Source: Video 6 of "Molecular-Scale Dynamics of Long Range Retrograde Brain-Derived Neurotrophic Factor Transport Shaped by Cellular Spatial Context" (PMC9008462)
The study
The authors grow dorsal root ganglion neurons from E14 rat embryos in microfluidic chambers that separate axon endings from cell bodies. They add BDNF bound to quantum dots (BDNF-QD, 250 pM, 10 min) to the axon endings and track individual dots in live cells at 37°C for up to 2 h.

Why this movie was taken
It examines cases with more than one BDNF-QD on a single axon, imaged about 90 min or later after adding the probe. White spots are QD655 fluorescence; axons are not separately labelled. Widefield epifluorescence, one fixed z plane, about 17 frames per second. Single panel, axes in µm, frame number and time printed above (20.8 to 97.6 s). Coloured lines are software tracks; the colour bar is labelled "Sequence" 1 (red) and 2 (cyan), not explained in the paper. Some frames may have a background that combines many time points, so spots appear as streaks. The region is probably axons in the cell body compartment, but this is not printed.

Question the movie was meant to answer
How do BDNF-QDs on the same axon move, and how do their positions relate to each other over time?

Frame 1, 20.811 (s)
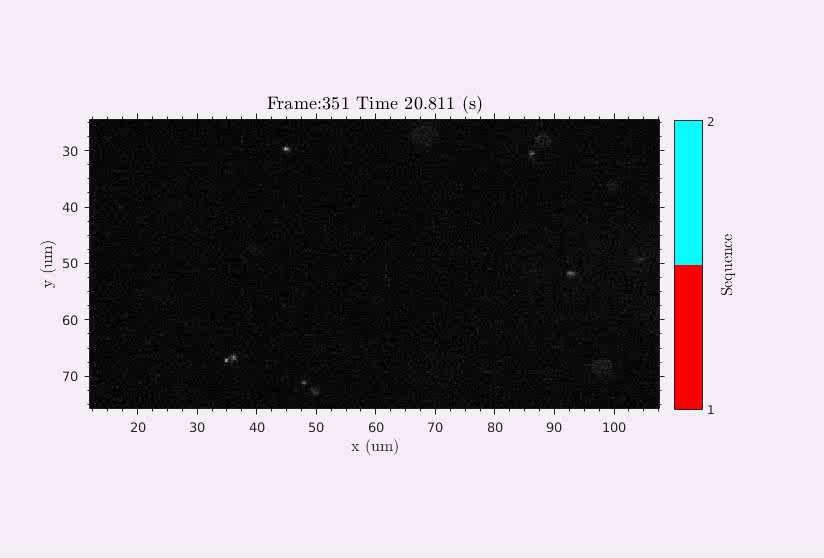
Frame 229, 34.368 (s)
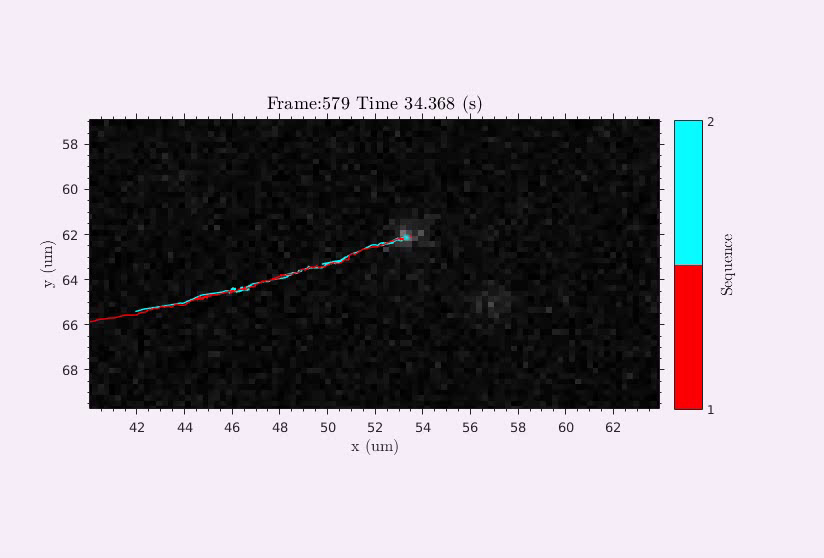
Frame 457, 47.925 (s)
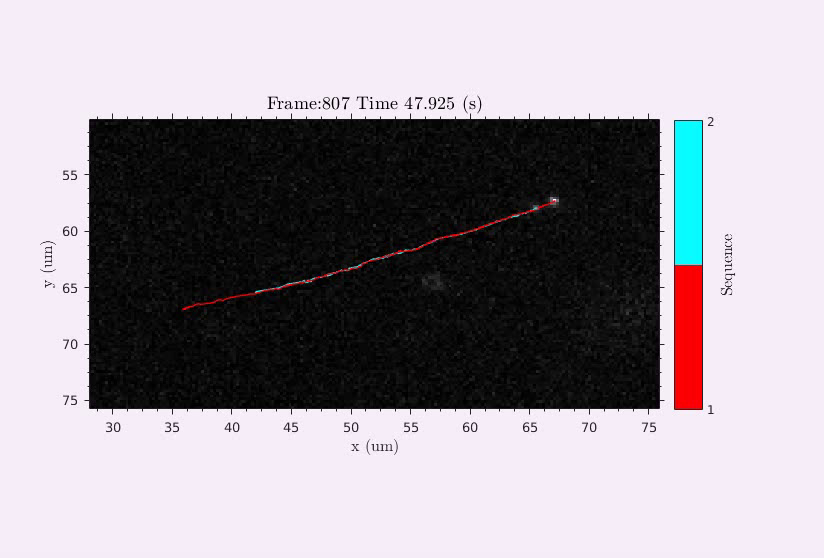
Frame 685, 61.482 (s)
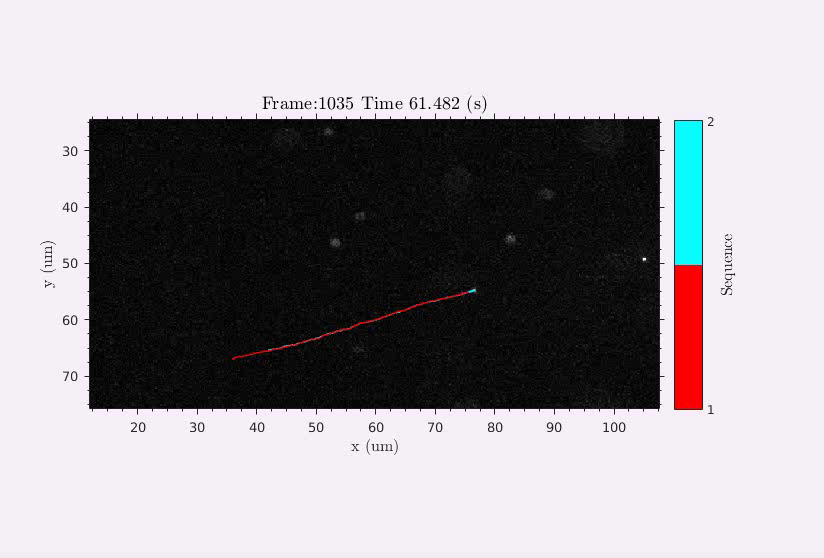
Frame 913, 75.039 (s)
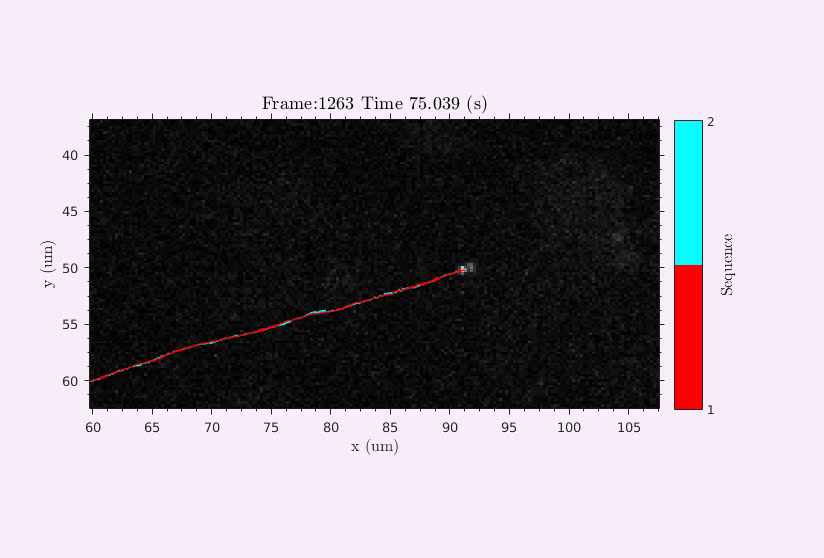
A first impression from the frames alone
Two BDNF carriers travel about 70 µm as a convoy whose gap varies but never clearly exceeds about 2 µm. Seen: both spots share one path for about 77 s, alternate runs of 1.5-3 µm/s with joint slow phases, and repeatedly close to below resolution and reopen to 1.5-2 µm. When the gap is wide the leader slows or slips and the follower gains; when it is narrow the leader is the faster. Known: endosome pauses and run lengths are usually treated as independent for each cargo. Inference: independent stop-and-go cargoes should probably have drifted many micrometres apart, so a bounded gap points to elastic coupling (a tether, or one stretchable tubular endosome carrying two QDs) or to resistance that moves or extends with them. The background does not explain this. The pair may have been chosen because it stayed together.

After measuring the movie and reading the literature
Two BDNF carriers travel as a bounded pair
In this one movie two labelled BDNF particles run about 70 µm along an axon together, repeatedly separating to about 2 µm and closing again, which suggests a physical link; the paper itself already reports the pair and the 2 µm limit.

First, what could not be settled. The test that would show a link, a membrane or two-colour label, does not exist here, and no population of same-axon pairs was available. The test meant to show elasticity came out neutral: ten simulated pairs that move independently but cannot exceed 2 µm give, through the same tracker, a mean speed correlation of 0.62 and a restoring slope of -0.68, against 0.65 and -0.73 in the movie. The restoring behaviour is thus what any bounded pair would show.

What is seen is the bound. In the raw image, straightened along the axon, two blinking lines braid from 20.8 s to about 94 s over 71-72 µm, with 12-15 openings. In the 126 of 323 frames where both dots are resolved, the gap has a median of 1.48 µm and a maximum of 2.12 µm. The authors' own tracks give at most 2.04 µm in x. The tracker follows a synthetic gap out to 3.5 µm, so the ceiling is not its doing. Unlinked motion does not produce the bound: 0 of 116 shifted pairs kept a relative range below 9.8 µm, and 0 of 500 simulated free pairs stayed within 2.12 µm.

I infer that these two dots are physically linked, in one long endosome or a chain of attached vesicles, at about 70%. This concerns one pair, chosen because it stayed together. Shared moving resistance is not excluded. In my tracks the leader alone slows as the gap widens, but the authors' tracks do not confirm it.

The paper already reports the finding. Its text gives pairs never more than 2 µm apart over more than 50 µm and suggests one endosome. Figure 7A plots the gap, Figure 4 counts 6 of 202 late dots, and this movie's caption states the limit, adding that pauses are not necessarily coordinated and identities may swap. My simulation agrees with that caution: correlated speeds need no coordinated pausing beyond the limit. The nearest other paper I opened found that tubular-looking carriers are often rows of small vesicles moving together (PMC5427517).

What is left as new is small: nulls showing that the bound is not chance under the speeds tested, and the result that a hard limit is enough. Of three other movies opened, none shows a bounded pair; Video 2 tracks 2 and 4 stay within 3.5 µm for a few seconds, too briefly to judge.

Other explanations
1. A slack link that only stops the leader at full reach, against a true elastic link: not separated. The hard-limit simulation matches the correlation and slope. The first reader's 'elastic' is therefore unsupported, though not excluded.
2. Shared resistance without attachment (about 18%). For: both pause or slip back together at 55-61 s. Against: the lag peak of 0 to -0.24 s does not fit pausing at fixed places, which predicts about 1.2 s. That lag came from smoothed tracks that coast through blinks, which favours zero, and was not repeated on resolved spots. A moving obstruction is not excluded.
3. Independent cargoes selected afterwards (about 9%). For: such cases are 6 of 202, so selection is real. Against: 0 of 116 shifted and 0 of 500 simulated pairs. Both nulls rest on this pair's speeds or on assumed speeds, not on a population of same-axon pairs.
4. Tracking or optical artefact (about 3%). Against: two blinking, crossing lines in the raw kymograph and the tracker control.

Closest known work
PMC9008462 (source, opened): same pair, same bound, same single-endosome idea. Left as new: only the nulls and the finding that a hard limit suffices.
PMC5427517 (opened by passages; nearest other paper): retrograde CTB carriers that look tubular are often rows of small vesicles that align and move together. Same kind of explanation; no two-particle gap dynamics.
PMC4735336 (opened by passages): NGF vesicles in DRG axons carry 2-8 dimers; no internal separation measured.
PMC3986401 (opened by passages): same group, QD-BDNF in somata; passages returned did not describe pairs.
PMC4674899 (abstract only): an imposed elastic tether stalls axonal endosomes.

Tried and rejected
- Elastic coupling as the reading of the restoring slope: withdrawn, because the hard-limit simulation gives the same slope and correlation.
- Leader-only slowing: not confirmed on the authors' tracks.
- First peak-pair tracker: could not follow blinking; replaced.
- Correlation 0.69 from smoothed tracks: replaced by 0.65 on resolved spots.
- Video 2 tracks 2 and 4: 2.7, 2.2, 2.1 and 3.5 µm apart in x at 2, 4, 6 and 8 s. They stay close for this short time, which goes against quick separation, but the record is short and the axons may differ.
- Not run: a population of same-axon pairs from other cells; the hard-limit simulation had only ten pairs, one set of assumed run and pause times, and only the leader-stopping form of the limit.

